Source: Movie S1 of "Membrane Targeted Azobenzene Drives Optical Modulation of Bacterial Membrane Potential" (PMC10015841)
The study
The authors treat the bacterium Bacillus subtilis with Ziapin2, a membrane-targeted azobenzene that can change shape when lit at about 470 nm, and test whether light then affects the cells' membrane potential.

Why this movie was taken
It shows Ziapin2-treated cells around a single light stimulus. Cells (probably wild-type NCIB 3610; the caption names no strain) sit on agarose pads with, per the methods, 1 µg/mL Ziapin2 and 100 nM TMRM, a cationic dye that accumulates more, and so is brighter, in cells with a more negative membrane potential. Single-panel epifluorescence, 100x objective, false colour (dark purple low, yellow-white high). Printed clock 0 to 5 min; 31 frames, matching the stated 10 s interval. By the methods, 470 nm light is given once for 10 s, just after the first TMRM image. No scale bar is visible. The last frame has relief-like bright and dark cell edges, unlike the first; frames may be shown as differences from a reference, but the paper does not say, so this is unsure.

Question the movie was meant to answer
Does the TMRM signal of Ziapin2-treated cells change after 470 nm light, and if so how over time?

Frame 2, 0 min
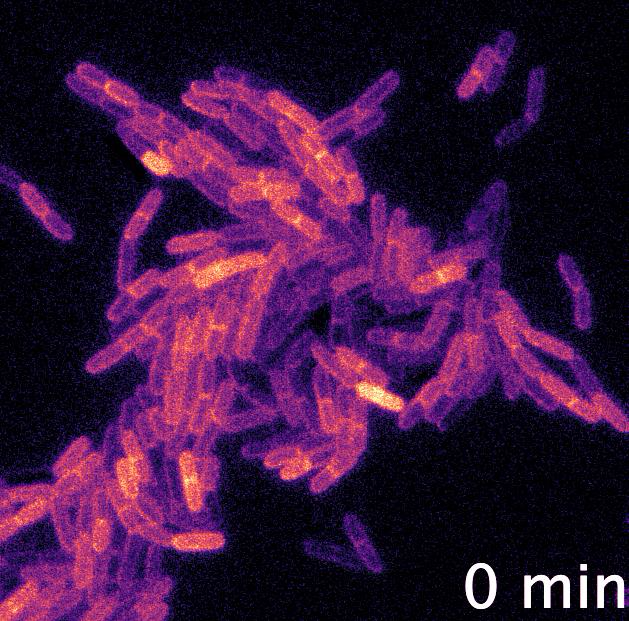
These *Bacillus subtilis* cells have probably already begun to respond to the light, because what shows here is most likely the TMRM they have gained since the pre-light image. The movie's opening image is blank, as a picture subtracted from itself would be, and this one, about 10 seconds later, already has a dark sliver beside one rod at the upper-left cluster's edge, below the empty background. Resting dye is therefore removed, and brightness reports uptake, the direction expected for hyperpolarisation.

Rods across the clusters and the isolated cells alike have gained dye. TMRM gain outlines many cells and marks cross-bands, probably division septa where two membranes lie together, so some new dye is membrane-bound. Uptake differs between neighbours: most rods have gained a moderate amount, some little, a few a lot. A faint rod may simply have changed little, whatever its resting potential, and overlap adds signal within the clusters.

Proton pumping and ion fluxes hold *B. subtilis* inside-negative. Ziapin2 is not visible, but in other cells its dimers thin the membrane and raise capacitance, and light breaks the dimers, giving a rapid hyperpolarisation (PMC10591468). Because TMRM must redistribute across the membrane, its signal lags behind fast voltage changes.

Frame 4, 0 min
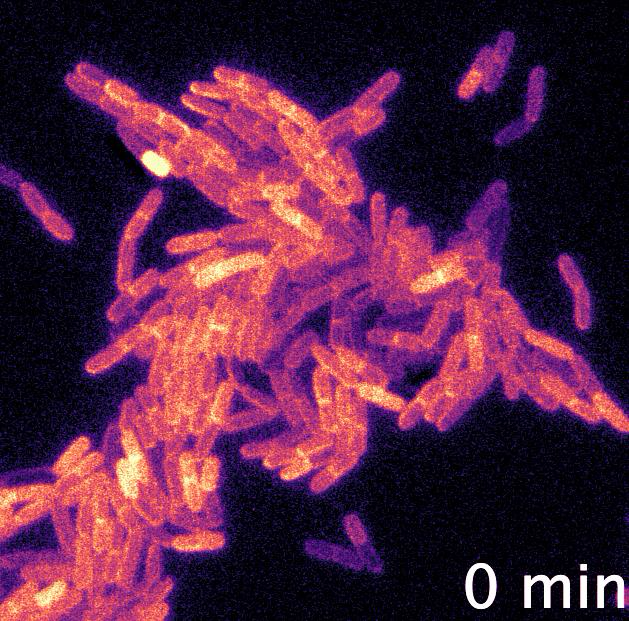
Nearly all cells are taking up more TMRM, the direction expected if they are hyperpolarising after the light. Between about 10 and 30 seconds the mean gain grows by roughly two fifths, step by step across clustered and isolated rods, and interiors fill in, so dye is probably entering the cytoplasm and not only coating the envelope.

The response differs between cells. A faint rod beside a bright one in the lower cluster brightens strongly, while the rod at the cluster's inner edge that had gained most dips slightly and then stays bright. In one rod of the isolated pair at the bottom, one half doubles its gain and the other fades, meeting at a sharp border, which suggests a completed septum separates two daughters with independent potentials. These opposite changes argue against a simple gain in exposure.

Ziapin2 acts far faster than this: in cardiomyocytes its hyperpolarisation appears within milliseconds of light onset (PMC9984557). A rise over tens of seconds probably combines TMRM's lag with longer-lasting ion flux, such as altered channel activity. Continued dye loading or an effect of light alone could contribute; without an untreated control, this movie cannot exclude them.

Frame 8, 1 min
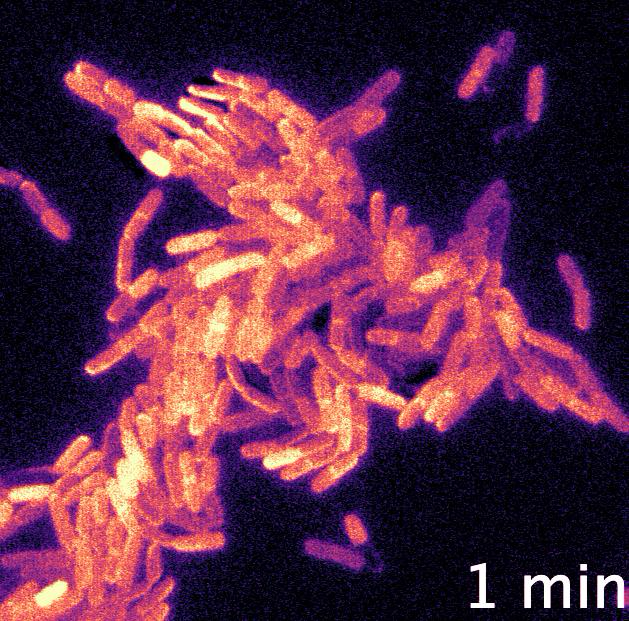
The cells reach their highest TMRM gain at about 60 seconds and have just stopped rising, so the hyperpolarisation signal built over about a minute and is now at its crest. Uptake slows as it nears the top: the mean climbs in smaller steps, levels off, and slips slightly in the last 10 seconds, although rods in the cluster's centre and lower left still hold dye through their interiors. That fits TMRM approaching balance with a more negative cytoplasm, probably while altered ion flux holds the membrane there.

The response remains cell by cell. In the isolated rod at the bottom, the bright daughter keeps gaining while its sister falls close to the pre-light level, with the border between them still sharp, which supports separate potentials. In the bent pair at the upper right, one rod brightens along its length while its partner shrinks to a thin, one-sided sliver, so movement is likelier there than dye loss. The lone bent rod below them changes little.

In the upper-left cluster, rods gain one bright flank beside a dark strip. A membrane potential should not load one side of a rod; a slight displacement since the pre-light image, from growth or drift, would. Cell interiors are the safer evidence.

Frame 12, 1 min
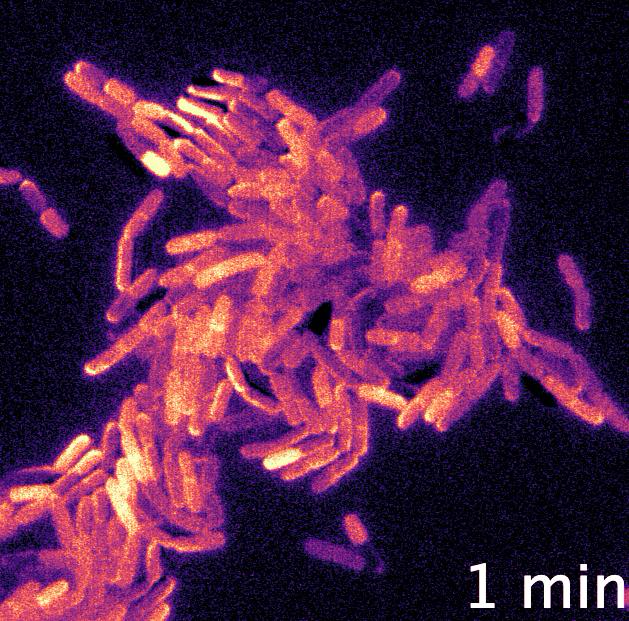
Most cells are now losing TMRM, as expected if the hyperpolarisation has passed its peak and their potential is returning toward rest. Over roughly 40 seconds the mean gain falls by almost a fifth, and rods through the cluster's centre and right side dim step by step, interiors included. A less negative cytoplasm holds less cationic dye, so TMRM would leak back out; probably the ion fluxes that raised the potential are subsiding or being opposed. The gradual fall again reflects dye redistribution as well as voltage.

This decline weakens continued dye loading as the sole explanation for the earlier rise. Bleaching or focus drift could contribute, but cells do not fall together. In the end-to-end pair at the top right, the lower rod loses about a quarter of its signal while the upper one gains, each throughout its interior and with a sharp border between them. The bright rod at the cluster's lower edge also keeps its signal. A uniform loss cannot explain this; touching cells probably peak at different times.

Black gaps sharpen beside some rods. The one in the cluster's centre opens abruptly in a single 10-second step, as it also did about 40 seconds after the light before partly closing, so a brief shift in position or focus is likelier than voltage.

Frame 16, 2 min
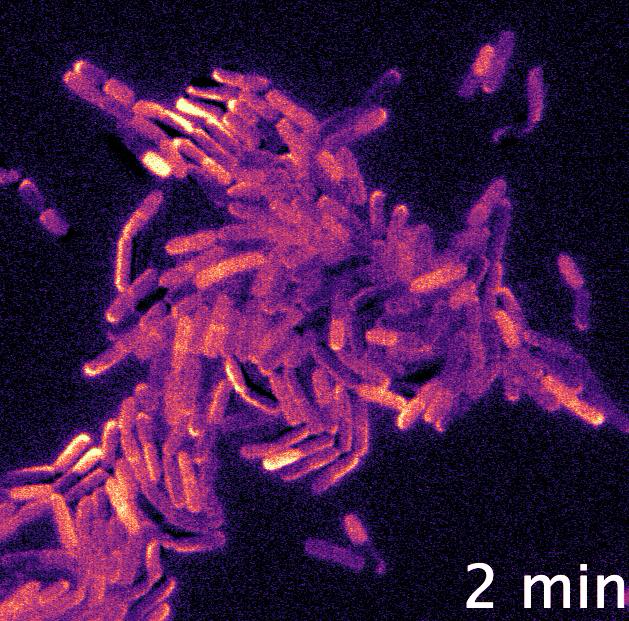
The cells keep losing TMRM, so the population's membrane potential is probably still relaxing from its hyperpolarised peak. This is the fastest stretch of the fall so far: over about 40 seconds the mean gain drops from roughly four fifths to three fifths of its peak. Rods through the cluster's centre dim gradually, most clearly in their interiors. Potassium efflux or another outward current may be subsiding, but TMRM cannot identify the ion. The slow, smooth fall also fits bleaching, which this movie cannot separate from repolarisation.

Cells do not fall together: the short, very bright rod at the upper-left cluster's edge stays bright, while an outer rod at the cluster's top right fades strongly. In the lone bent rod at the right, the lower half loses much of its dye within about 20 seconds while the upper half holds or gains a little, with a sharp border between them. This again fits septum-separated daughters with independent potentials, although a focus shift could contribute.

Outlines that stand out as interiors fade are bright mainly along one side of each rod, which points to slight displacement since the pre-light image and not to dye kept in the membrane.

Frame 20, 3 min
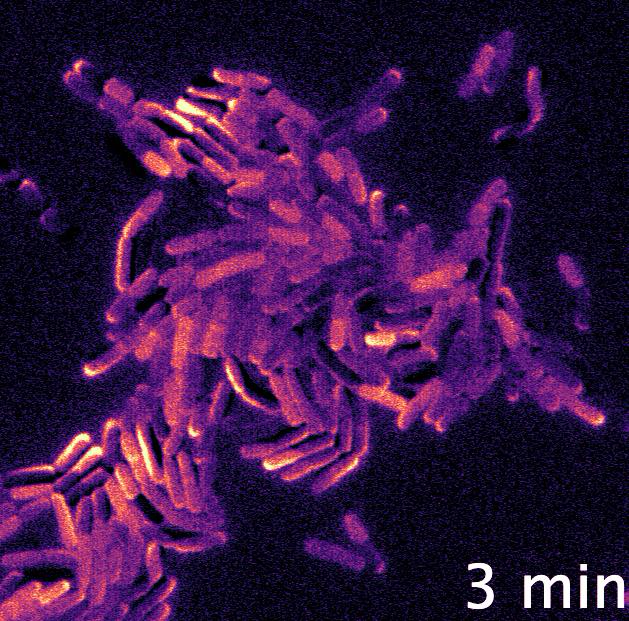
The population is still losing TMRM about two to three minutes after the light, which suggests that membrane potential keeps falling from its hyperpolarised peak. Rods throughout the central mass dim gradually, and the isolated rods fade with them, both halves of the lone bent rod at the right included. Dye efflux probably trails the voltage, so the potential itself may have settled sooner. Bleaching remains possible.

Individual cells leave the peak at different times. The short rod at the upper-left cluster's edge, which had stayed bright, drops sharply within about 10 seconds and then stays lower, perhaps a late depolarisation, though a focus shift could do the same. Several central rods now stand out because their neighbours lost more dye.

One short rod right of centre brightens strongly over the last 20 to 30 seconds. Renewed hyperpolarisation is possible, but black gaps and bright flanks appear beside it at the same time, so cells shifting within the crowded cluster are likelier.

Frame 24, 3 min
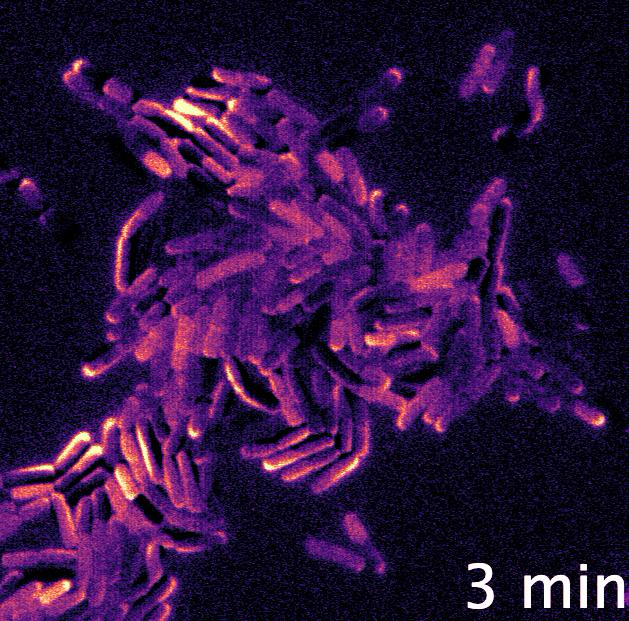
The cells continue to lose TMRM, so the population is probably still repolarising from its peak, more slowly now: the mean gain falls from a little under half to a little over a third of its maximum. The loss is gradual over about 40 seconds and clearest in cell interiors: rods through the central mass fade, as do the isolated rods at the far left and right. The short rod that had brightened right of centre dims again, so its rise was no lasting hyperpolarisation.

In the chain at the lower right and the rods projecting at the upper right, the bodies nearly vanish, leaving bright ends that mostly face away from the cluster. If brightness is dye gained since the pre-light image, a vanishing body means a cell back near its starting dye content, and probably near its resting potential, while the bright tip marks where it now reaches beyond its old outline. Growth pushing cells outward would do that, and outlines across the cluster do creep slightly outward.

A dark patch among the central rods does not deepen steadily: it opens abruptly in the last 10-second step, at a site where a gap has flashed open before. That favours a shift in position or focus over depolarisation below rest.

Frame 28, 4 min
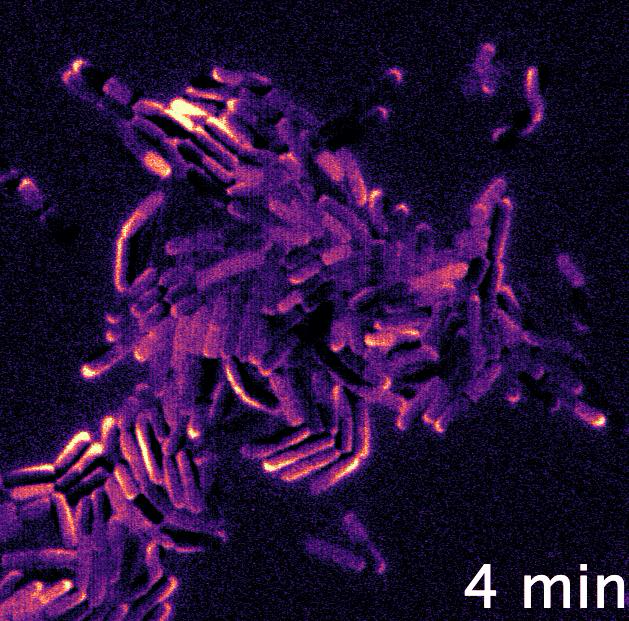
The cells go on losing TMRM, so the population is probably still repolarising about four and a half minutes after the light. The loss keeps slowing but has not stopped: about three tenths of the peak gain remains, so most cells still hold somewhat more dye than before the light. Rods through the centre and right of the main cluster fade over about 40 seconds, as do the isolated rods at the top right and bottom.

Loss remains uneven. A short rod at the cluster's right edge loses nearly half its interior signal, while the bright rod just inside it barely changes and some upper-left rods stay bright. Bleaching alone should not produce such different time courses; local ion flux or focus could.

The central dark patch widens, bodies in the lower-right chain darken, and the lower half of the lone bent rod at the far right sinks below the empty background. If these are difference images, such cells now hold less dye than before the light, which would fit a local undershoot below resting polarisation; bleaching, displacement or defocus would also do it. Only a small minority of cell area is affected. The bright outer rims barely move, so new displacement explains little of the general fall.

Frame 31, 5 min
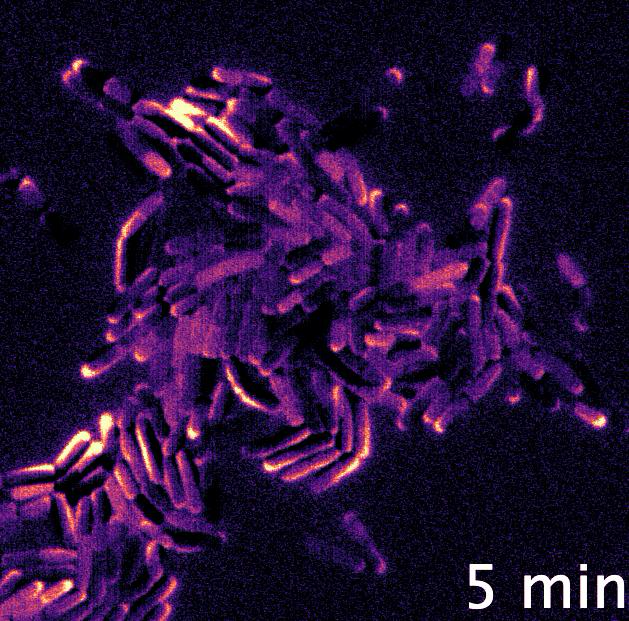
The population is still losing TMRM, but only modestly in this last half minute. It is probably near the end of a slow repolarisation without having clearly settled: about a quarter of the peak gain remains, so the average cell still holds a little more dye than before the light. Most central rods dim slightly through their interiors, as does the short rod at the upper-left cluster's edge, while the bright rod at the cluster's right side largely holds its dye. In the isolated pair at the bottom, one rod fades towards background while its neighbour stays visible, again showing cell-to-cell differences.

Some bodies in the lower-right chain reappear, and new dark margins open beside the lower-left cluster and an isolated rod at the top right. Slight movement or refocusing fits these better than voltage, and weakens my suggestion that the chain had depolarised below rest.

Overall, TMRM rises to a peak about a minute after the light, then declines over four minutes most of the way back to its starting level, consistent with transient hyperpolarisation followed by slow repolarisation toward rest. Bleaching may add to the fall, and attributing the rise to Ziapin2 requires a light-only control.

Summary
*Bacillus subtilis* keeps its cytoplasm electrically negative by pumping protons and moving other ions, and cationic TMRM accumulates accordingly. The movie most likely shows change from the pre-light image: its opening picture is blank, and later ones contain areas darker than the empty background. Brightness is then dye gained, and the pre-light level is the zero. By about 10 seconds clustered and isolated rods alike had gained dye, already some two thirds of the later peak. The mean gain peaked at about 60 seconds, as expected if the population had hyperpolarised. Ziapin2 acts within milliseconds in other cells, so the minute-long rise probably reflects longer-lasting ion flux plus the time TMRM needs to cross the membrane.

From just after 1 min the cells lost dye. The mean gain was about three fifths of its peak at 2.5 min, under half at just over 3 min and about a quarter at 5 min, with the loss slowing throughout. Most cells therefore moved back toward their starting level without clearly falling below it, as expected for repolarisation toward rest. Neighbouring cells differed throughout.

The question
Yes, the TMRM signal changes: it rises for about a minute after the light, then falls over the next four minutes most of the way back to its pre-light level. The simplest reading is transient hyperpolarisation, then repolarisation.

The movie answers the question partly. The direction and timing of the rise are clear, but its size in millivolts is not, and subtracting the reference hides each cell's resting signal. Movement and bleaching blur the late frames. In the paper's other movie, with repeated light, similar rises recur about every 10 minutes and mostly subside within two to three minutes without shrinking, so lasting bleaching is unlikely to explain the whole fall. Neither movie shows a light-only or Ziapin2-free control, so the change cannot be assigned to Ziapin2 from them alone.

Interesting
1. Touching cells can follow opposite courses. In the end-to-end pair at the top right, the lower rod loses about a quarter of its signal between 70 and 110 seconds while the upper one gains, with a sharp border; one isolated rod at the bottom splits the same way within 30 seconds. Sealed daughters may control potential separately. Confidence is moderate, because focus could differ. Test: label membranes to confirm septa, take z-stacks, and track raw TMRM per cell.

2. Recovery is slow and incomplete by 5 min, and only about a tenth of the cell area ends below the pre-light level. Those dark places could be a local undershoot, but some open abruptly in a single 10-second step, which favours displacement or defocus. Confidence in a true undershoot is low. Test: analyse unsubtracted images, include unlit and Ziapin2-free cells with identical exposures, and follow recovery for longer.

3. Bright rims, many facing outward, and dark gaps sharpen at cluster edges and chain ends by 3 and 5 min, and outlines creep outward by roughly one to two hundredths of a rod width every 40 seconds. Cells may still be growing and pushing outward after the stimulus; treated cells in the other movie do multiply. Confidence is moderate, since uniform drift would not spread outlines but refocusing and fading could mimic it. Test: measure rod elongation in phase contrast with fixed beads as references.

